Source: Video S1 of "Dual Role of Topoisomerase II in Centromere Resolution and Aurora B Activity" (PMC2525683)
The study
The authors use RNA interference, enzyme inhibitors and live time-lapse confocal microscopy in cultured Drosophila S2 cells to test what topoisomerase II does to chromosomes and centromeres during cell division.

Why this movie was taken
It is the control, a cell not depleted of topoisomerase II, for comparison with depleted cells. The S2 cells stably express RFP-H2B (histone; red, chromatin) and CID-GFP (centromere marker; green). Left: merge of both channels. Right: CID-GFP alone in white, with small coloured dots added by the authors' tracking; two dots of the same colour mark the two CID-GFP signals of one centromere pair. Only some pairs carry dots. Each Z-stack covers 10 µm in ten optical sections, one every 30 s. The printed clock is in seconds, with 0 s set by the authors at anaphase onset; it runs from -1290 to 90 s. No scale bar is shown.

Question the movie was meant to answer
In a control cell, how do the chromatin and the two centromere signals of each pair behave over time during mitosis, and where does each signal go?

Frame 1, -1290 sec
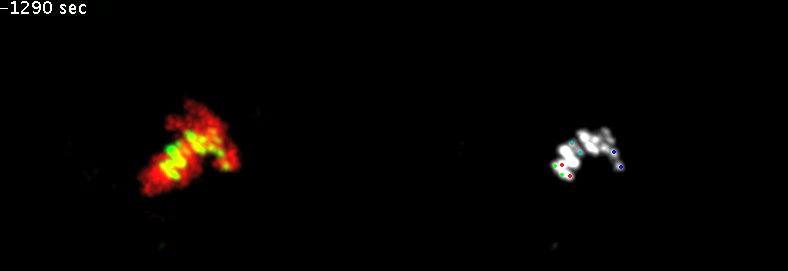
This Drosophila S2 cell is in mitosis about 21 minutes before anaphase, probably in late prometaphase, as its RFP-H2B chromatin is condensed but still forms a bent, uneven mass instead of a straight plate.

Each replicated chromosome carries two sister chromatids. CID, the fly centromeric histone H3 variant, marks where each sister builds a kinetochore to capture spindle microtubules. From other work, sisters attached to opposite poles are pulled apart at their centromeres while cohesin and residual DNA entanglements hold them together. Topoisomerase II removes those entanglements by passing one duplex through a cut in another, and separase cleaves cohesin at anaphase. This control shows centromere behaviour with the enzyme present.

The CID-GFP signals already form a band through the middle of the chromatin, with chromosome arms projecting to either side, so much of the set has probably congressed. In the three tracked pairs along the straighter half of the band, the sisters lie across it, one toward each face, as expected of bi-oriented chromosomes. The fourth pair sits out on the bent limb, off the main line, so its chromosome may still be aligning. Spindle and microtubules are unlabelled, so attachment is inferred, and one frame cannot show tension or movement.

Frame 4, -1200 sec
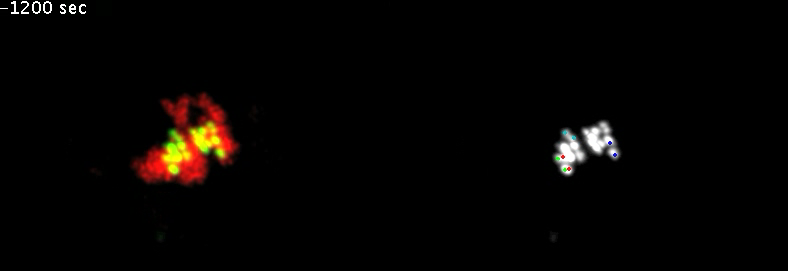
The chromosomes keep repositioning without sister separation, as expected in prometaphase, while the spindle presumably sorts their attachments. The CID-GFP band has resolved into two groups of centromeres with a clearer gap, and the arms on one side have spread apart, so the set is still not a single plate.

The pair on the bent limb drew closer to its neighbours. Its sisters, the widest apart of the tracked pairs at first, came closer by the next time point and had only partly re-spread by now. That resembles the centromere "breathing" seen in other cells as kinetochore microtubules grow and shrink, with the linked chromatin recoiling when pull drops; rotation in depth could also shorten the apparent gap. The pair between the groups shifted with both sisters together toward one face. The other two tracked pairs kept roughly constant spacing. Sisters staying paired suggests their linkage is intact.

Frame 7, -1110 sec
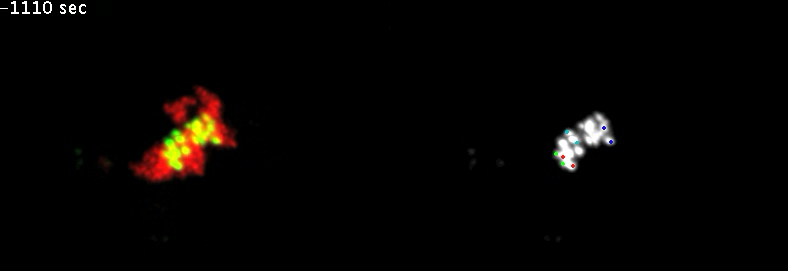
The chromosomes are moving closer to a common plate. The gap between the two centromere groups narrowed by -1170 s, and the groups now form a more continuous, straighter row. This looks like progress in congression, although a slight turn of the whole mass could add to it. Alignment is incomplete, as arms still splay from one face.

The four tracked pairs lie across the row, which fits bi-orientation. Their spacing changes independently. The pair beside the former gap widened gradually by nearly half, mostly because one sister moved inward while the other stayed near the face. The bent-limb pair narrowed by about a fifth, then spread by about half in 30 s to become about the widest by -1110 s. The two pairs at the opposite end only fluctuated around an unchanged spacing. Such unsynchronised, partly reversible changes fit each pair responding to its own kinetochore pull and elastic chromatin link, though tilt in depth and tracking error matter at this scale. No pair has separated for good, so sister linkage probably persists.

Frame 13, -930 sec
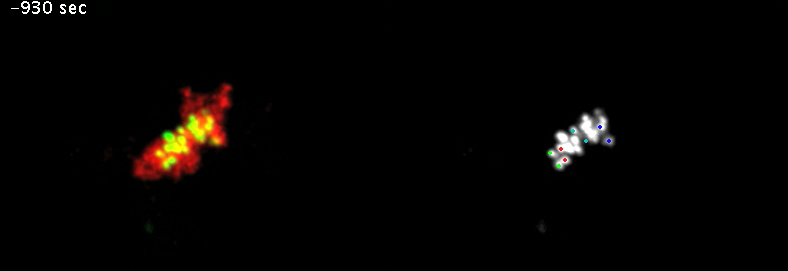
The chromosomes are still jostling into alignment, with sisters held together. At one end of the row, the two tracked pairs that overlapped have moved apart along the plate axis, mostly after -990 s: one to the outer edge, the other inward. The crowded centromere cluster there resolved into separate CID signals, so neighbouring chromosomes seem to shift independently within the plate. The row is straighter, but a narrow gap between the two groups is visible again and arms still project from one face, so I would call alignment continuing but not complete.

The pair in that gap narrowed to about two-thirds of its widest spacing by -960 s, then widened by nearly half within 30 s as one sister moved toward the far group. A brief drop in kinetochore pull followed by renewed stretch would do this, as would tilt in depth or a dot placed on a neighbouring signal. The inner end pair did the opposite, widening by about a third at -960 s and closing again by -930 s. The bent-limb pair fluctuated without lasting change. All tracked sisters remain across the row, consistent with bi-orientation and intact linkage.

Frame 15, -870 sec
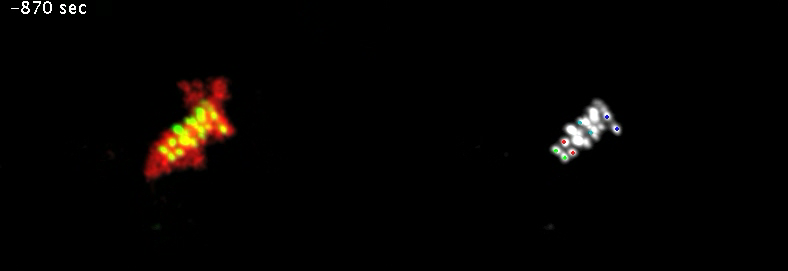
The chromosomes are drawing into a more continuous row while the sisters stay linked. The gap between the two centromere groups was partly bridged by -900 s and is largely filled by -870 s, with CID signals running in a near-unbroken band, so congression has probably advanced. The same gap has closed and reopened before, so this may not last. Alignment is still incomplete: the bent-limb pair sits to one side of the row, and arms still project from the opposite face.

At the other end, the two neighbouring tracked pairs now show as four distinct CID signals. The inner pair widened by about a third by -900 s, then partly relaxed. The outer pair held its spacing until -900 s, then lost about a third of it. Adjacent centromeres therefore do not change in step, which favours local kinetochore pull and elastic recoil over a rigid turn of the plate, though individual tilt could contribute. The pair near the gap kept its spacing.

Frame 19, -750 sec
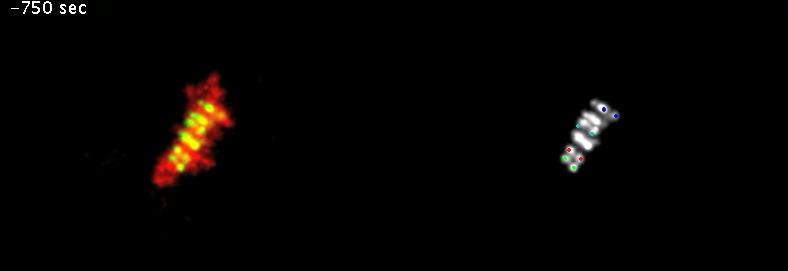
The chromosomes are being organised into a straighter metaphase-like plate, still with no sister separation. Over these two minutes the whole row turned by roughly 15°, and most tracked pairs turned with it, so their sisters still lie toward opposite faces. Bi-oriented chromosomes would do this if the spindle itself rotated, probably as its astral microtubules interacted with the cell cortex; drift of the whole rounded cell would look the same.

The bent-limb pair was already roughly parallel to the other pairs and stayed so as the row turned; it caps the end of the row, though still toward one face. The spread arms at that end have drawn together and point more along the plate, so the bend is lessening. The near-unbroken CID band did not last: it has resolved into bars across the plate with gaps between them, as sister pairs side by side would appear.

The outer pair at the opposite end regained most of the spacing it had just lost, while the other tracked pairs only fluctuated slightly, which fits a balance between opposing pull and intact linkage.

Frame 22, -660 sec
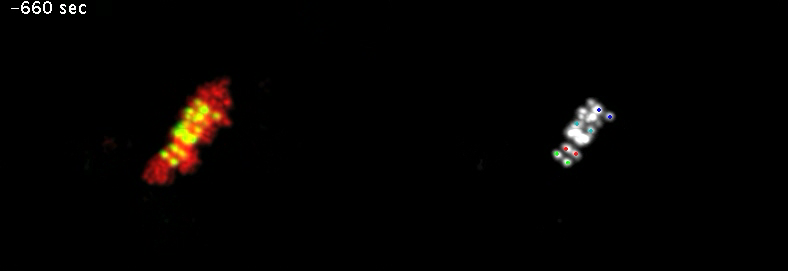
The chromosomes continue to settle into a compact plate, with every tracked sister pair still linked. The plate swung slightly one way by -720 s and then turned back by roughly 10° by -660 s, with the pairs staying across it. The earlier turn therefore looks like part of spindle or cell rocking, not steady reorientation. At the end with the bent-limb pair, the arms have drawn from a two-pronged spread into a narrower bundle along the plate, though that pair still lies toward one face.

The centromeres keep breathing. In the middle, one bright CID bar split into two signals across the plate by -720 s and merged again by -660 s. Sister stretch and recoil could do this, but so could neighbouring pairs overlapping. The inner pair at the opposite end was at full spacing at -690 s, then lost about a quarter within 30 s, while its outer neighbour did not change. Such local recoil suggests an elastic link, probably cohesin with pericentromeric chromatin, although tilt remains possible.

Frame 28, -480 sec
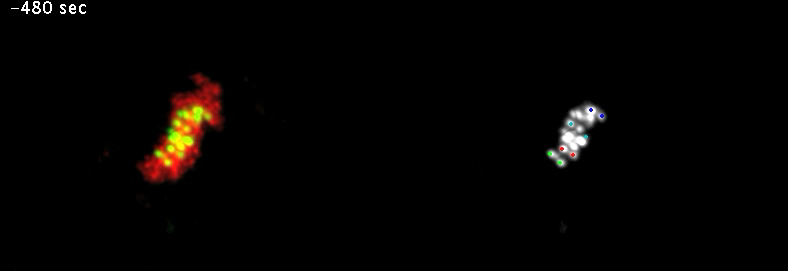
The chromosomes now look closest to a metaphase plate, with sister centromeres under sustained but unequal stretch and none released. From -570 to -540 s the CID signals resolved into two parallel rows, one toward each face with chromatin between them, as expected if most chromosomes are bi-oriented. By -480 s some signals in the middle had merged again, so the clear double row was partly transient.

The middle tracked pair widened by about half by -570 s and still keeps more than half of that gain, more lasting than its earlier breathing; stronger opposing pull is likely, although one dot now sits at the edge of a crowded cluster. The inner pair near the opposite end also widened by nearly half by -570 s, held until -540 s, then lost about a quarter of its spacing by -480 s. The outer pair and the bent-limb pair only fluctuated.

The notch between arm bundles beside the outer pair closed by -570 s, but arms at the other end still bend away. This suggests chromosome arms remain mobile while linked centromeres bear the load.

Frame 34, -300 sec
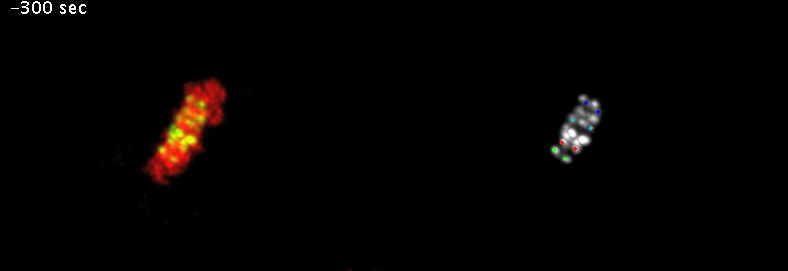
The chromosomes have now formed a recognisable metaphase plate, while the spindle checkpoint, from other work, would be holding sisters together until all kinetochores attach. The bent-limb pair, off line since the start, swung into the row by about -390 s, and from -360 s the CID signals lie as two near-parallel files with chromatin between them, clearest at about -330 s. That is the arrangement expected when nearly all chromosomes are bi-oriented. The uneven arms at that end drew in to a blunt mass by -300 s, though still bulging toward one face.

The middle pair's stretch was not as lasting as I suggested: it lost about a third of its spacing between -420 and -390 s, then recovered most of it by -300 s. An elastic, intact link would recoil this way, but one dot also moved from the edge of a bright cluster to a separate dim signal, so part of the change may be tracking. The other pairs only fluctuated. CID-GFP looks dimmer toward the formerly bent end, probably from focus depth or bleaching, not CID loss.

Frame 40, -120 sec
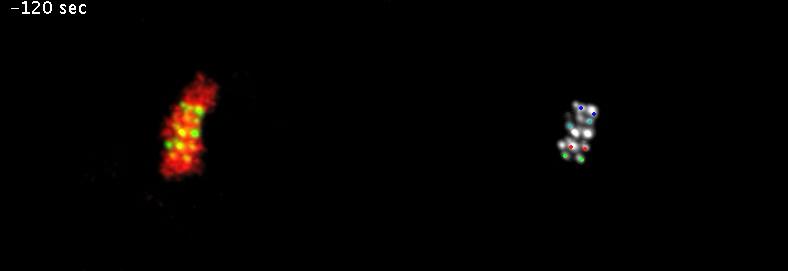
The chromosomes hold at metaphase with sisters still linked, two minutes before anaphase. The plate turned by roughly 15° in two steps, about half by -240 s and the rest at about -150 s, and most tracked pairs turned with it, consistent with further spindle or cell rocking. The arm lobe bulging from one face at the formerly bent end shrank, leaving a narrower bundle along the plate, so trailing arms are still being gathered in. The plate nevertheless remains slightly curved.

The two CID files did not stay distinct: bright signals lay between them in mid-plate around -270 to -240 s and again near -150 s. Other CID signals now sit at the chromatin margin, where H2B is faint, as expected if kinetochores lead toward the poles. The end pair away from the former bend fluctuated, then widened by about half from -180 to -120 s. Its inner neighbour narrowed by about a fifth at -270 s and recovered. With no general widening, this still resembles local stretch and recoil, not sister release.

CID-GFP partly brightened again at the formerly bent end, supporting focus depth or signal overlap over bleaching as the cause of its earlier dimming.

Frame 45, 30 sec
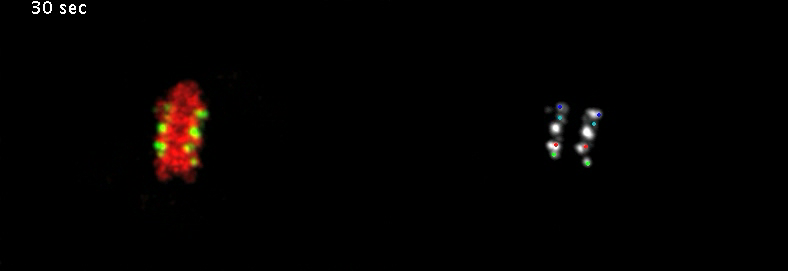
The cell has entered anaphase, and sister centromeres are now being pulled to opposite sides. The first sign came before the authors' zero: from -60 s the two CID files began to open, and a bright untracked pair in mid-plate widened step by step to about twice its -120 s spacing by 0 s. The tracked pairs were less even. The two at the end away from the former bend widened by about a quarter to a third at -30 s while the former bent-limb pair briefly narrowed, and by 0 s most were wider. The fastest change came between 0 and 30 s, when all four widened together to about 1.7 to 2.7 times their -120 s spacing. This shared, unreversed widening differs from the earlier breathing, so the link between sisters has probably gone. In other work, APC/C triggers separase to cleave cohesin, and shortening kinetochore microtubules then draw sisters poleward.

No CID signal remains between the files, so no centromere visibly lags. The centromeres lead at the chromatin margins, whereas H2B still fills the middle. The mass has broadened and is notched at one end, as expected if arms trail and have yet to separate. Any remaining entanglements would be topoisomerase II's task, but this control shows only that centromeres part promptly with the enzyme present.

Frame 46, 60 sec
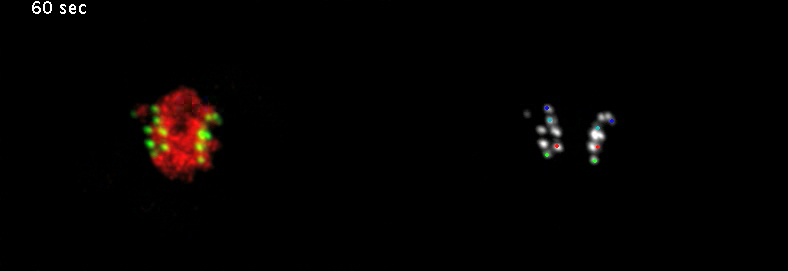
The sister centromeres are moving steadily poleward while the chromosome arms trail behind, which is the normal order in anaphase A. All four tracked pairs widened again in 30 s, three by about 40% and one end pair by about 65%, so the release seen earlier has continued without recoil. Shortening kinetochore microtubules probably provide the pull.

Chromosomes do not move in lockstep. Merged CID signals resolved into separate spots, and one file is now staggered. Beside the fastest pair, one faint CID signal runs well ahead with a small tuft of H2B behind it, perhaps a short chromosome with little arm to drag. In the inner tracked pair, one sister hardly moved while its partner did most of the separating, so poleward motion is uneven.

H2B has thinned at the centre but still joins the two sets, especially toward the ends of the plate. The end notch did not open into a split. Long or overlapping arms would explain this; residual entanglement cannot be judged here.

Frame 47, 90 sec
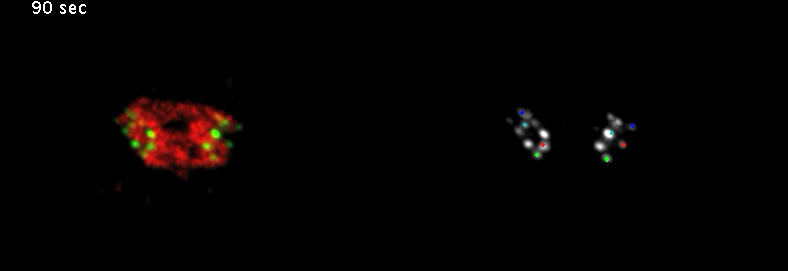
The sister sets are moving apart faster, with the chromosome arms being drawn after their centromeres. Three tracked pairs added about 70-100% to their spacing in 30 s and one end pair about 45%, so poleward motion sped up rather than staying steady as I suggested. One sister of the inner tracked pair appears to jump outward to a faint CID signal, which may be a tracking switch, but untracked bright signals also parted. Kinetochore microtubule shortening probably drives this; spindle elongation could add to it, as in other work most S2 cells start both together (PMC3080273), but the poles are unlabelled.

The chromatin has lengthened along the division axis and narrowed along the former plate, while its central gap opened into a clear hole. H2B still joins the two sets along both sides, with a tuft left midway, as expected of long arms disengaging last. Each tracked pair sent one sister to each side. One very faint CID signal trails just inside one set, so a centromere there may lag slightly. The arms have not yet parted, so whether they resolve fully cannot be judged at this moment.

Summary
In mitosis, opposing kinetochore pulls align the chromosomes while sister chromatids stay linked; releasing that link then lets the sisters travel apart. The spindle is unlabelled, so attachment and force are inferred.

From -1290 to about -600 s, this S2 cell gathered a bent chromatin mass into a straighter row. The tracked sister centromeres lay across it, and their spacing changed independently and mostly reversibly, consistent with pull against an elastic link. By about -390 s the off-line pair had joined the plate. Two near-parallel files of CID appeared from about -360 s but blurred again between about -270 and -150 s. The plate turned but held through -120 s.

The files began to open from -60 s, and a bright untracked pair had doubled its spacing by 0 s. From 0 to 30 s all four tracked pairs widened together and did not recoil, consistent with loss of cohesion. By 90 s their spacing was roughly four to eight times that at -120 s. Centromeres led, arms trailed, and H2B still joined the two sets around a central hole. The recording continues to 420 s: by 120 s the chromatin had split into two masses with a clear gap, and by 420 s the tracked sisters were roughly 16 to 22 times as far apart as at -120 s, with separation slowing toward a plateau.

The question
The movie answers clearly for the tracked centromeres and for the bulk chromatin. Sisters stay paired across the forming plate, stretching and recoiling (-1290 to -120 s), then separate to opposite sides, beginning at about -60 s and fastest after 0 s. At 90 s each tracked pair has one dot in each CID set, and it stays that way to 420 s. One very faint CID signal trails inside one set from 90 s but travels with it. One pair's outward jump at 90 s may be a tracking switch, and untracked pairs cannot all be followed through crowding. Chromatin compacts into a plate, stretches behind the centromeres and parts between 90 and 120 s, leaving only a small, fading H2B speck midway; fine DNA threads below detection cannot be excluded. One control cell cannot by itself show what topoisomerase II does, but in the authors' depleted cell (Video S2) chromatin still spans the space between centromere groups 640 s after anaphase onset.

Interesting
1. CID-GFP brightness differs between chromosomes. The brightest mid-plate pair looks matched, but its display is near saturation, and at 0 s the two end tracked pairs each have one visibly brighter sister. Earlier S2 work found that old CID halves at each division and goes equally to daughter cells, with new CID loaded in metaphase (PMC3093364), so the mismatch may only be depth or overlap. Confidence is low that sisters match here. Test with chromosome-specific FISH and unsaturated, calibrated CID intensity.

2. Centromeres do not travel in step. At 90 s several faint ones lead and bright ones lie nearer the midzone, but by 180 s bright signals lead one set, so brightness does not predict order. A faint signal trails inside the other set throughout. Arm drag or uneven kinetochore pull could cause this; confidence in the cause is low. Test by tracking identified chromosomes in 3D, or by cutting arms with a laser.

3. The plate turned repeatedly, including roughly 15° in two steps between -300 and -120 s, and the division axis became nearly perpendicular to the final plate. Astral microtubules and cortical dynein could rotate the spindle; in the authors' tubulin-labelled control (Video S5) the spindle itself turned by about 10° over eight minutes. Confidence is high for the turning but low for its cause, since the whole cell could roll. Test by labelling tubulin and cortex, then depleting dynein or Mud.

